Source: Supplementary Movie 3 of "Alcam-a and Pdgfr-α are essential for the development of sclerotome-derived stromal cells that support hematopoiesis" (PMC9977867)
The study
The authors film living zebrafish embryos to learn how stromal cell progenitors (SCPs) of the caudal hematopoietic tissue, a blood-forming niche in the tail, arise from ventral cell clusters in the caudal somites, and test what the cell adhesion molecule Alcama and the receptor Pdgfr-α do in this.

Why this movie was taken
It shows cells expressing normal, full-length Alcama fused to eGFP, for comparison with two mutant forms filmed separately. A Tg(cspg4:Gal4; UAS:RFP) embryo was injected at the 1-cell stage with a UAS:alcama-FL-eGFP construct. RFP (red) marks cells of the ventral clusters and their derivatives, somewhat mosaically; GFP marks the Alcama fusion protein, present in only some of these cells because the construct was injected. Left panel: RFP and GFP overlaid (green, yellow where they overlap). Right panel: GFP alone, in grey. Live fluorescence imaging, one image every 6 min for about 20 h from 23 h post-fertilization; the printed clock (h:min:s) starts at 0. Scale bar 20 µm.

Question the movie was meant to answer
Where does full-length Alcama-eGFP lie in the cells that express it, and how do these cells behave over time?

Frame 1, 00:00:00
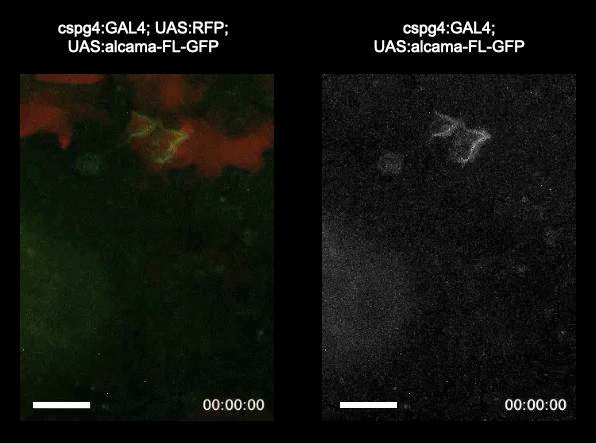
At the ventral edge of the tail somites, small clusters of mesodermal cells hold the future stroma of the caudal hematopoietic tissue. Stromal cell progenitors are expected to leave these clusters and move ventrally, among the vessels of the caudal vein plexus, where their descendants support blood stem cells. To do so they must loosen some contacts while probably keeping others. Alcama is a candidate for those contacts: in other systems, ALCAM is a transmembrane immunoglobulin-family protein that binds ALCAM on neighbouring cells and connects to actin through its cytoplasmic tail. Gal4 drives extra full-length Alcama-eGFP in a few cspg4-lineage cells, so the movie can show where the intact protein sits as they move, as a reference for the mutants.

At 23 hpf the labelled cells are still gathered in the clusters, and the territory ventral to them holds almost no RFP-positive cells. RFP fills the cell bodies, whereas Alcama-eGFP outlines what look like one or two adjoining cells and leaves their interiors dim, as expected for a plasma-membrane protein. It is strongest along edges facing RFP-positive neighbours, suggesting enrichment at contacts, although membrane seen edge-on would also look brighter. A faint process may already extend from one cell's free side, but no emigration is visible yet.

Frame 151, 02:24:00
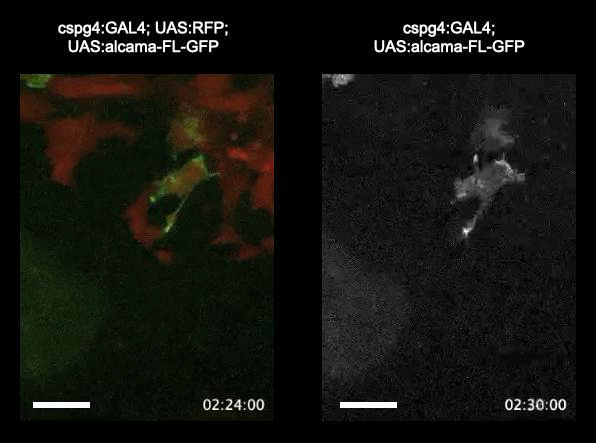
Emigration has begun: SCPs are leaving the cluster ventrally, strung out but still in touch. An RFP-positive cell without detectable Alcama-eGFP goes first, pushing out a blunt process within the first hour. It then trails a thin stalk back to the cluster, and its front bends and branches, reaching roughly 30 µm below the cluster's original edge. Other RFP-positive cells further along the cluster also descend.

The Alcama-eGFP outlines prove to be two cells: one stays dorsal, while the other follows the leader, at first only thin strands spanning the gap between them. From about 01:12 the follower gathers Alcama-eGFP into a bright spot on the side beside the leader's stalk, and by 02:24 it has a slender process with a bright tip at the leader's front. This fits Alcama clustering at contacts that keep follower and leader connected, perhaps through actin anchorage, but folded membrane or vesicles could also make bright spots, and overexpression may exaggerate them.

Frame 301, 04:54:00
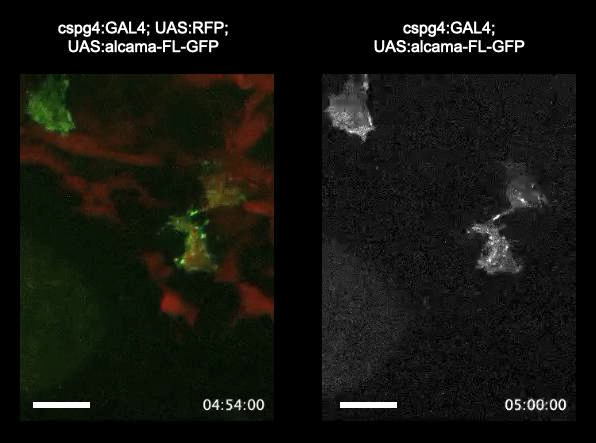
The follower replaces one ventral process with another and shifts its body into the new one. Its slender process thickens alongside the leader's front until about 02:54, then retracts by 03:18, so that contact was transient. The cell, now lying parallel to the cluster, pushes out a new ventral arm from its middle. By 04:54 the RFP-filled body occupies this arm, suggesting trial protrusion followed by body translocation.

Meanwhile the follower repeatedly connects with the dorsal Alcama-positive cell. Alcama-eGFP concentrates along its dorsal edge and in small spots at protrusion bases and tips, and part of that edge has a labelled partner: a bright spot there meets a thin, dim strand from the dorsal cell at 02:36–02:42, a bright spike points to that cell at 03:30, and from about 03:54 the dorsal cell's own dim process spans the gap. By 04:54 a bright, thin strand joins them, probably a tether or retraction fibre. This fits clustering where two expressing cells touch, but the rest of the edge faces an RFP-free gap, where unlabelled neighbours or membrane folding could explain it.

The leader stretches ventrally mainly before 03:18; its neck then thins, and from about 03:36 its front and rear are separate RFP bodies, so it may be two cells travelling together. Later descent is largely shared by the whole tissue, probably drift or growth, so it overstates migration.

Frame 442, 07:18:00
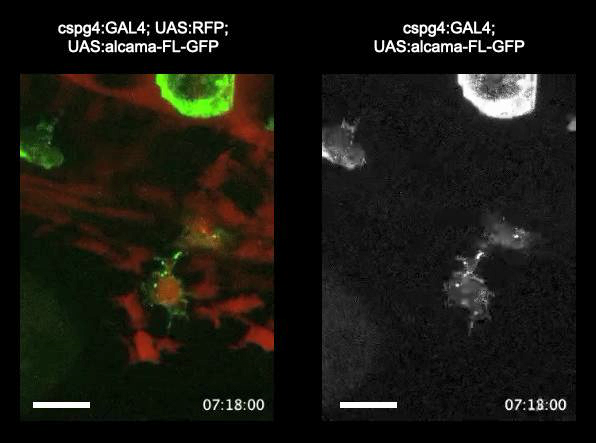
The follower stays linked to the dorsal Alcama-positive cell, with one brief lapse, while its body becomes compact. The thin strand of 04:54 narrows to a bright spot and a barely visible remnant at about 05:06–05:12; the follower then extends a straight, bright process that reaches the dorsal cell by about 05:42 and persists until at least 06:54. Such renewal and persistence favour an adhesive tether over a mere retraction fibre. Since both cells descend with the tissue and their spacing hardly changes, active migration is small here.

Alcama-eGFP concentrates along this link and at its tip, while the body bears spots, perhaps vesicles or membrane folds. By 07:18 the process is branched and its contact with the dorsal cell is uncertain. The RFP-filled body is rounder and fringed with short protrusions, probably probing its surroundings.

Further dorsally, another Alcama-positive cell rounds abruptly by 05:42 and respreads by 06:06. This suggests mitosis, but two daughters cannot be confirmed at the edge of the field. A large, very bright cell mostly enters with the shared drift.

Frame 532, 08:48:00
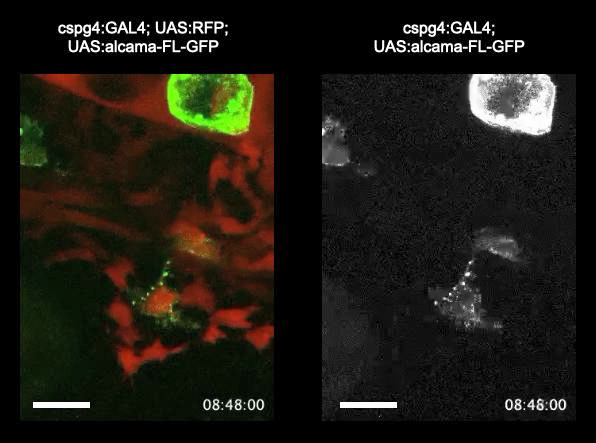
The follower holds position and remodels its dorsal link instead of migrating. The branched tip resolves by about 07:36 into a single stalk with one bright Alcama-eGFP spot near its end. Late in the interval the stalk becomes a beaded strand, and by 08:48 it reaches, or nearly reaches, the dorsal cell. The spots continue along the follower's dorsal margin, so they are not confined to contact with that labelled cell. They could be Alcama clusters, vesicles, or membrane pearling as the strand thins under tension. The beading makes a retraction fibre plausible again, though the link's long life still suits a tether.

The follower also flattens and extends a low process along the body axis. Below it, an RFP-positive SCP, probably the former leader, compacts by about 08:18, then respreads and branches toward neighbours, so SCPs nearly surround the follower by 08:48. That probably begins a stromal meshwork. Division is possible, but no daughters are resolved. Most descent still follows tissue drift.

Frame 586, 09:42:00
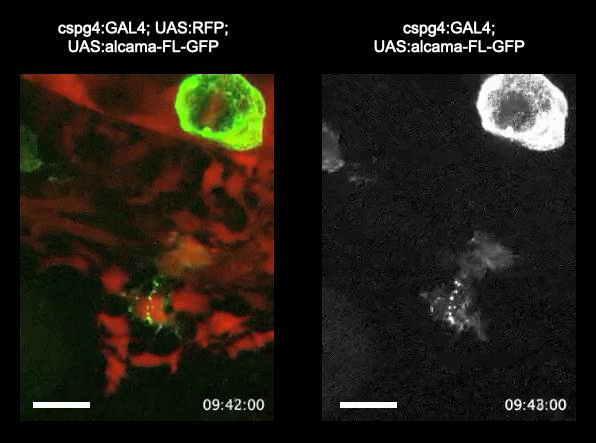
The follower and the dorsal Alcama-positive cell close the gap between them, with the dorsal cell doing part of the work. Its bright ventral edge fades and it spreads into a dim, ragged sheet that by 09:42 extends down to the tip of the follower's stalk. The beaded stalk meanwhile shortens into a few spots near the body. A tether pulling in slack could explain this, but so could the dorsal cell simply spreading.

Alcama-eGFP spots multiply across the follower's body by about 09:12–09:24, then fall mostly into a line running from the stalk across the body. Such rapid rearrangement over the RFP-filled body weakens strand pearling as the full explanation and favours mobile vesicles or surface clusters; trafficking of overexpressed protein is possible.

The follower retracts its low axial process early and later extends fine ventral projections. Below it, RFP-positive SCPs draw out into thin bridges and a longer ventral process, opening the mesh, though drift accounts for much of their descent.

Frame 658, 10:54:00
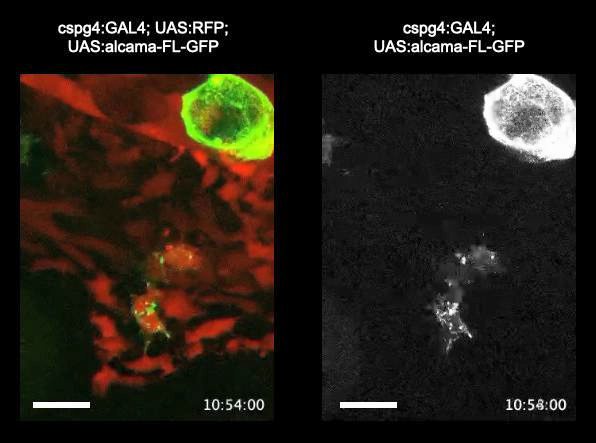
Both Alcama-positive cells round up and respread in turn, most likely dividing about 12 minutes apart. The dorsal cell draws in its ragged sheet and is compact and spotted by 10:30. By 10:42 it has elongated into a brighter and a dimmer part with an Alcama-eGFP spot between them, and by 10:54 the dimmer part has begun to spread toward the follower, as expected of two daughters with a fresh contact. The follower withdraws its projections into a tight ball by 10:42, and by 10:54 is a two-lobed body with bright Alcama-eGFP across its middle. Speed and shape favour mitosis, with Alcama perhaps gathering at new daughter contacts, but chromosomes are unlabelled and a brief contraction remains possible.

During rounding, Alcama-eGFP spots cover each cell, probably because retracting membrane carries the protein inward. The stalk shrinks to almost nothing by 10:42, so the dorsal cell's earlier approach was temporary. The spots and dim membrane that lie in the gap by 10:54 adjoin the dorsal cell's dimmer part, so this spreading part, and not only the old stalk, probably re-forms the link.

Ventrally, RFP-positive SCPs replace their long downward process with a nearly continuous chain along the body axis.

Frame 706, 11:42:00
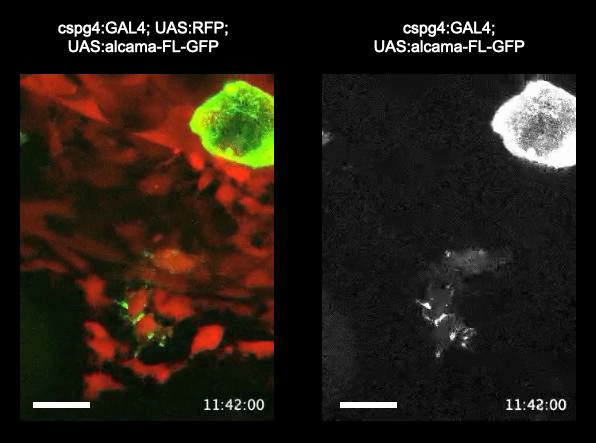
The follower has completed its division: two RFP-filled daughters now sit one above the other, toward and away from the somite, so the two-lobed body at 10:54 was mitosis and not a brief contraction. Alcama-eGFP condenses from scattered spots into a sharp bar between them by 11:00 and still marks their boundary at 11:42. This is the clearest contact enrichment so far, suggesting that Alcama holds the sisters together. Two apposed membranes seen edge-on, or membrane delivered during cytokinesis, would also brighten the bar.

From about 11:18, the upper daughter also gathers Alcama-eGFP at its outer margin, facing an RFP-poor gap, and the lower one at its ventral projections, so enrichment is not restricted to labelled contacts.

The dorsal cell's two parts both persist: the brighter one lies along the axis and loses most spots, while the dimmer one spreads as a faint sheet toward the upper daughter. Two parts of steady, different brightness for an hour after rounding favour a completed division, although no clear gap yet parts them. Ventrally, SCPs shorten and compact, breaking the chain into separate bodies; this may be retraction or mitotic rounding.

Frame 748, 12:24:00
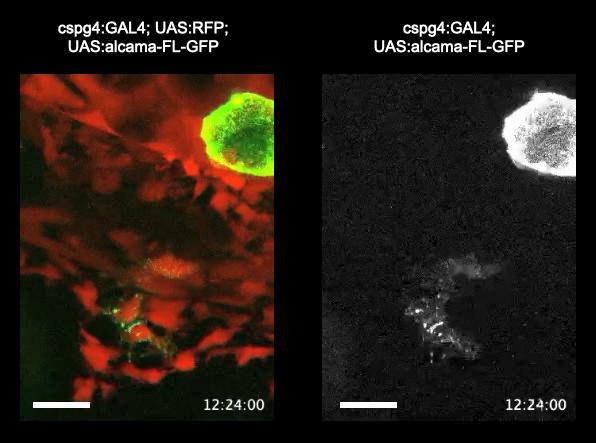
A ventral RFP-positive SCP divides, so the rounding left open at 11:42 was mitotic for at least this cell. It is a smooth oval until 11:48, two small bodies by about 11:54, and from about 12:00 its daughters flatten and elongate, helping rebuild the ventral chain by 12:24. Division therefore adds cells to the forming stroma while neighbours stay close. This cell lacks detectable Alcama-eGFP, so rapid rounding and respreading do not require the extra protein.

The follower's daughters remain together. Alcama-eGFP at their boundary breaks into spots around 11:48–12:06, then sharpens into a short arc with flanking spots by 12:18–12:24. Its persistence more than an hour after division favours a maintained contact over a brief cytokinetic deposit, though membrane overlap could still brighten it. The upper daughter's outer spot becomes smaller by 12:24, while the lower daughter loses most bright ventral spots and spreads a dim, ragged process. Faint membrane still spans the gap above the upper daughter; it belongs to the dimmer of the two dorsal parts, probably a daughter of the dorsal cell that touches or overlaps the follower's daughter.

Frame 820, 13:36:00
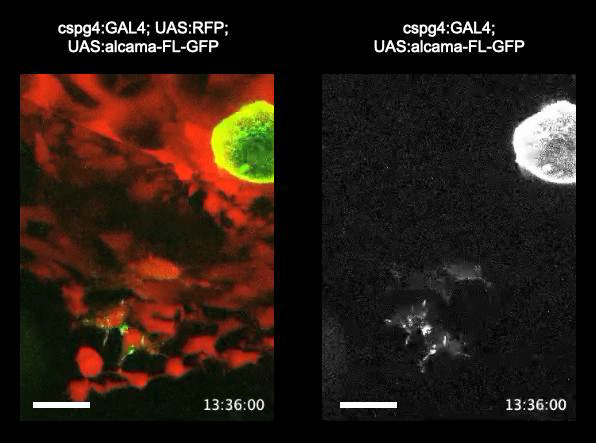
The follower's daughters move apart but stay joined at a narrow point, where Alcama-eGFP is concentrated. Their boundary is a bright bar at 12:36, then narrows as the bodies separate along the body axis, leaving one bright knot between them by 13:36, over two hours after division. A contact that shrinks yet stays bright suggests Alcama clustering at a remaining adhesion, although compressed membrane would look similar.

The protein also collects away from this contact. The upper daughter carries mobile spots, probably vesicles or clusters, and by 13:36 fine bright projections. The lower daughter has a slender ventral process that reaches the RFP-positive chain, or nearly so, by about 13:18, with a bright hook near its base at 13:24. Both daughters thus seem to be probing for new contacts.

The dimmer dorsal part draws away from the upper daughter and lies along the axis beside the brighter one, leaving a mostly dark gap below, so that link is probably lost. The two now look like separate cells, which makes the dorsal division likely. RFP-positive SCPs also divide: the compact body beside the upper daughter becomes two round bodies at 12:48 that then flatten side by side, and a ventral SCP is a smooth oval by 13:30–13:36, probably entering mitosis.

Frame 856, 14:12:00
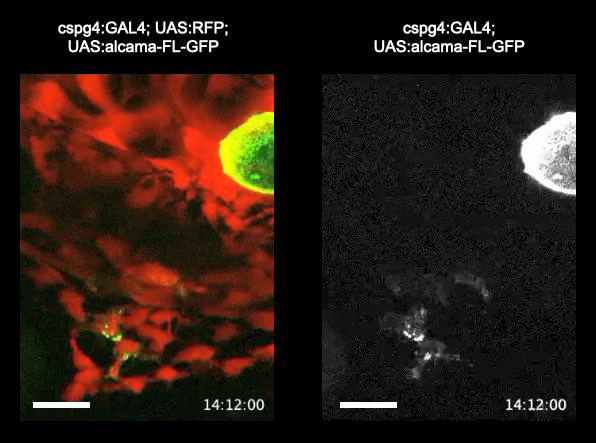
The lower follower daughter turns its probing process into a thick arm. The slender ventral process already touching, or nearly touching, the RFP-positive chain fills with RFP from about 13:54 as cytoplasm enters, so by 14:12 a thick arm joins the body to the chain, or nearly so. Alcama-eGFP stays brightest at the arm's base and is dimmer toward its tip, so the new connection does not visibly depend on strong Alcama clustering there.

The upper daughter withdraws its fine ventral projections by about 13:54. Alcama-eGFP then forms a ragged arc on its ventral margin by 14:06–14:12, with the brightest end where the lower daughter touches it. The knot of 13:36 therefore probably persists as part of this arc, a retained sister contact, while the part bordering the RFP-free space may be membrane gathered by retraction.

The oval ventral SCP divides: two bodies appear by 13:42, then flatten and elongate. By 14:12 a long process extends dorsally toward another SCP, closing a mesh opening around the RFP-free space.

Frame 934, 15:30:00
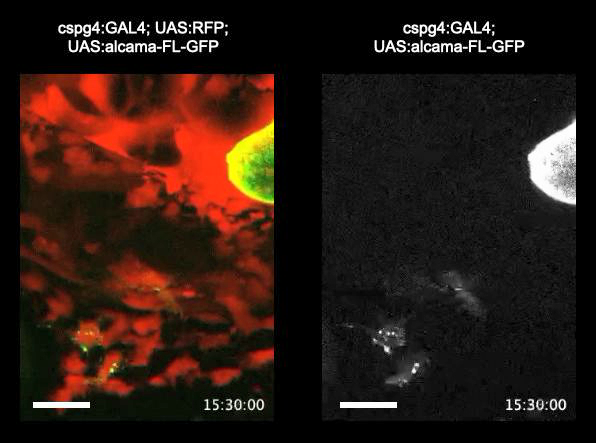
The follower's daughters finally appear to let go of each other, about four hours after division. Alcama-eGFP first bridges them from the upper daughter's ventral arc, then draws into a beaded strand along the RFP-free space by about 14:54. By 15:06 the gap is dark, which suggests that the arc included a retained contact and that the strand broke or retracted.

The upper daughter becomes compact, probably by retracting, with mobile spots over its body. It also holds a fine, bright-tipped thread along the body axis, plausibly a filopodium or retraction fibre, and extends a short ventral projection by 15:30. The lower daughter keeps its arm at the RFP-positive chain and shifts its body toward it. Alcama spots reach down this arm around 14:24–14:36, so the weak tip signal at 14:12 was temporary, but later brighten mainly along the cell's side and dorsal end.

The dorsal cell's division becomes clear: at 14:30–14:36 a dim patch and a brighter one lie apart along the axis, and both last to 15:30, the dim one fading. The SCPs' long dorsal process is also lost, so mesh links keep turning over.

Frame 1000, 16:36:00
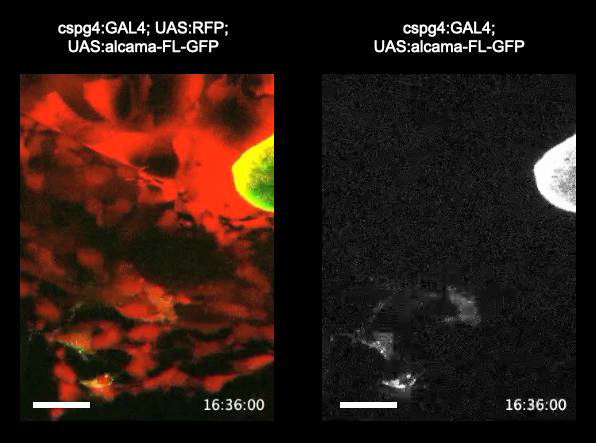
The follower's daughters stay apart and settle into the stromal mesh by changing shape, with no clear ventral migration beyond the shared drift. The upper daughter remains compact until about 16:12, with mobile Alcama-eGFP spots and short projections, then flattens and by 16:36 is drawn out along the body axis beside an RFP-free space. Most of its spots give way to dimmer, more even signal plus a ventral edge, as if folded membrane or vesicles had returned to a spreading surface. The lower daughter shortens its arm, becoming an RFP-filled oval outlined by Alcama by 16:24. It then flattens into the ventral chain, its brightest signal at one end and along its margin, possibly a new contact.

A faint Alcama-positive arc stands out above the upper daughter by 16:36. It follows the rim of the dim dorsal daughter, which has lain there all along, so that cell's edge is probably brightening and may be nearing the upper daughter again. An SCP's thick bridge to the chain thins and is lost by 16:24–16:36, widening a mesh opening.

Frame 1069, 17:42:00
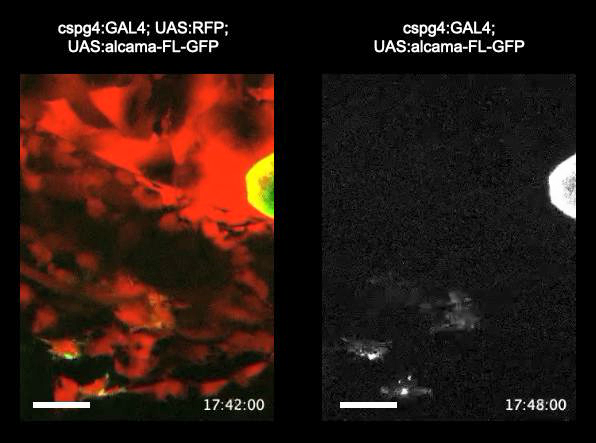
The follower's daughters keep changing shape in opposite directions, and neither shows clear ventral migration. The upper daughter gives up its drawn-out form for a compact, spotted body by about 17:12, then flattens again with fine fringes. It moves a few micrometres along the body axis, away from the dorsal cells, and ends with its brightest Alcama-eGFP on the margin facing an RFP-free space. With no labelled partner there, the margin could be anchored to unlabelled cells or matrix, or hold folded membrane. The lower daughter's margin signal breaks into spots by 16:48. It then spreads low along the ventral chain, keeping a bright central spot and a spotted dorsal process, which suggests mobile clusters or vesicles rather than one fixed junction. The Alcama panel runs 6 min ahead by the end, so single spots cannot be matched to RFP.

The faint arc above the upper daughter breaks into dim patches by 16:48–17:00 and fades, so any renewed contact there was brief. The dim dorsal daughter itself remains as a very faint sheet at 17:42, still beside its brighter, ragged sister.

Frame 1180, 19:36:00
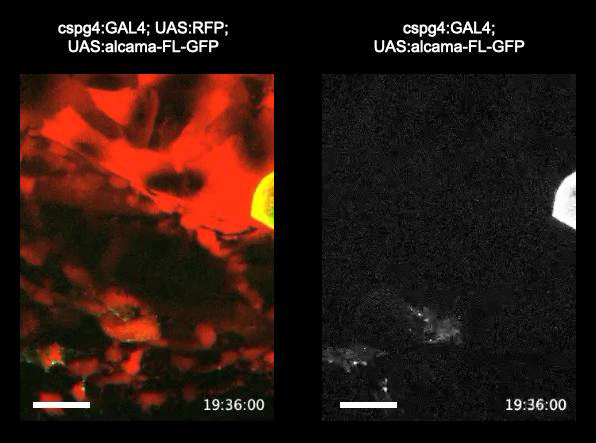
The follower's daughters briefly reach toward each other again but do not visibly rejoin. The upper daughter trades its bright ventral margin for scattered Alcama-eGFP spots by 18:18–18:42. At 19:18 it sends a fine, bright-based thread toward its sister, which is gone by 19:36. This fits a probing filopodium, though a new contact cannot be confirmed. The upper daughter then lies spread along the axis with dim fringes, while the lower daughter loses its low spread along the chain by about 19:18 and narrows, with spots stacked along a dorsally pointing process.

In the brighter dorsal daughter, spots stand out from about 18:00 and by 19:36 form an oblique row bordering an RFP-poor pocket between two RFP-positive bodies. Alcama could be clustering at neighbour contacts there, but vesicles or folded membrane remain possible.

Ventrally, an RFP-positive ring and much of the chain break into compact bodies. Hours after emigration, SCPs therefore still remodel, with Alcama-eGFP mobile on membranes and processes rather than fixed at stable junctions.

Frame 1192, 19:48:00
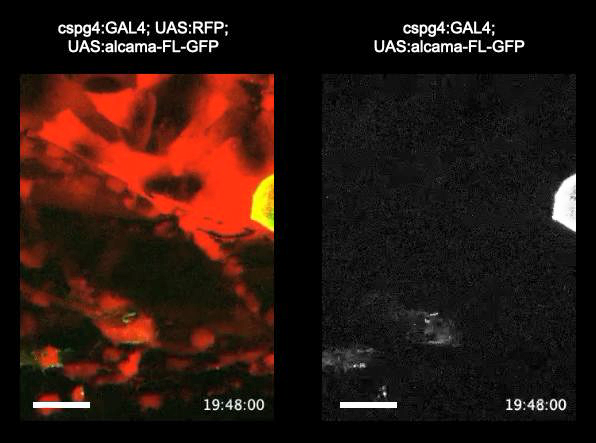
The brighter dorsal daughter reorganises its Alcama within minutes: its oblique row of spots loses its far end and gathers into a short, bent bright bar by 19:48. The two panels now agree, placing the bar in the RFP-poor pocket, at the margin facing the neighbouring RFP-positive body. This fits clustering at a neighbour contact, though a membrane fold or merging vesicles could look the same. The bar is not the only enrichment: a bright line also runs along the ventral edge of the adjoining RFP-filled body at both times, facing an RFP-poor gap, and dim Alcama-eGFP covers the body between.

The lower follower daughter probably withdraws its dorsally pointing process, since its RFP now fills a short oval with the spots close against it. The upper daughter stays spread and fringed, and the sisters remain apart. Beside the dorsal cell, a small RFP-positive body without detectable Alcama-eGFP becomes irregular and moves closer to its neighbour, possibly reaching for contact. The rest of the ventral chain barely changes.

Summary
SCPs leave the ventral somite cluster while keeping some contacts, then divide and remodel into a loose stromal mesh. At 00:00 labelled cells are clustered, with Alcama-eGFP outlining two of them. By 02:24 an RFP-positive leader without detectable Alcama-eGFP has moved ventrally, followed by one Alcama-positive cell while the other stays dorsal. Thin Alcama-positive strands already join these two at 02:36–03:54. The follower replaces one protrusion with another and shifts its body by 04:54. It renews its link to the dorsal cell by about 05:42 and keeps it as a process that is beaded at 08:48, while SCPs gather around it. Much later descent is shared tissue drift. The dorsal cell rounds at 10:30 and the follower at 10:42; each yields two daughters, clear by 11:00–11:42 for the follower and by 14:36 for the dorsal cell. RFP-only SCPs divide at about 11:54, probably 12:48, and 13:42. The follower's daughters keep a shrinking, Alcama-bright contact, bridged until about 14:54 and apparently lost by 15:06. They then change shape near or within the ventral chain, without clear migration beyond drift. Mesh bridges form and break until the end, so the stroma is still being rearranged at 19:48.

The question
Partly answered. Full-length Alcama-eGFP lies at the cell surface: in outlines at 00:00, along processes and in spots at 08:48, and between daughters at 11:42 and 12:24. Spots over the body at 15:30 could be surface clusters or vesicles; ALCAM is known to be endocytosed and recycled in other cells (PMC8533996). Enrichment at contacts is clearest between the daughters and along the link between the two expressing cells, but bright margins also face RFP-free spaces, where unlabelled neighbours may lie. The expressing cells protrude, descend, divide, touch and separate, so the extra protein does not visibly prevent these behaviours. In the companion film of the ΔN mutant the signal is smoother and less spotted, which suggests that the spots are not just membrane folds, but brightness and scale differ. Few cells express the protein and there is no membrane control, so the movie cannot show that Alcama causes adhesion or directs migration.

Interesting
First, Alcama-eGFP changes from outlines at 00:00 to mobile spots by 08:48. SCPs may replace broad contacts with small clusters or internalise the protein as they emigrate. The change is clear in the follower, its cause uncertain; tagging endogenous Alcama alongside membrane and endosome markers would test it.

Second, the bar between daughters at 11:42 narrows to a knot at 13:36 and ends in a strand lost by 15:06, about four hours after division. Sisters may use Alcama to stay together after mitosis. A cytokinetic bridge is the alternative, though in the zebrafish surface epithelium bridges last only about 26 minutes (PMC8034978). I am fairly confident of the lasting contact, not of Alcama's role; membrane and midbody markers would control for overlap and bridges, and timing sister separation after Alcama loss would test function.

Third, the follower and dorsal cell, repeatedly linked for hours, round about 12 minutes apart near 10:30–10:42. This could mean coordinated cell-cycle timing, but RFP-only SCPs divide over the next three hours, so a shared proliferative phase or coincidence may suffice. Confidence is fair that both divided, low that they are coordinated; cell-cycle reporters in many linked and unlinked pairs, plus link ablation, would test it.

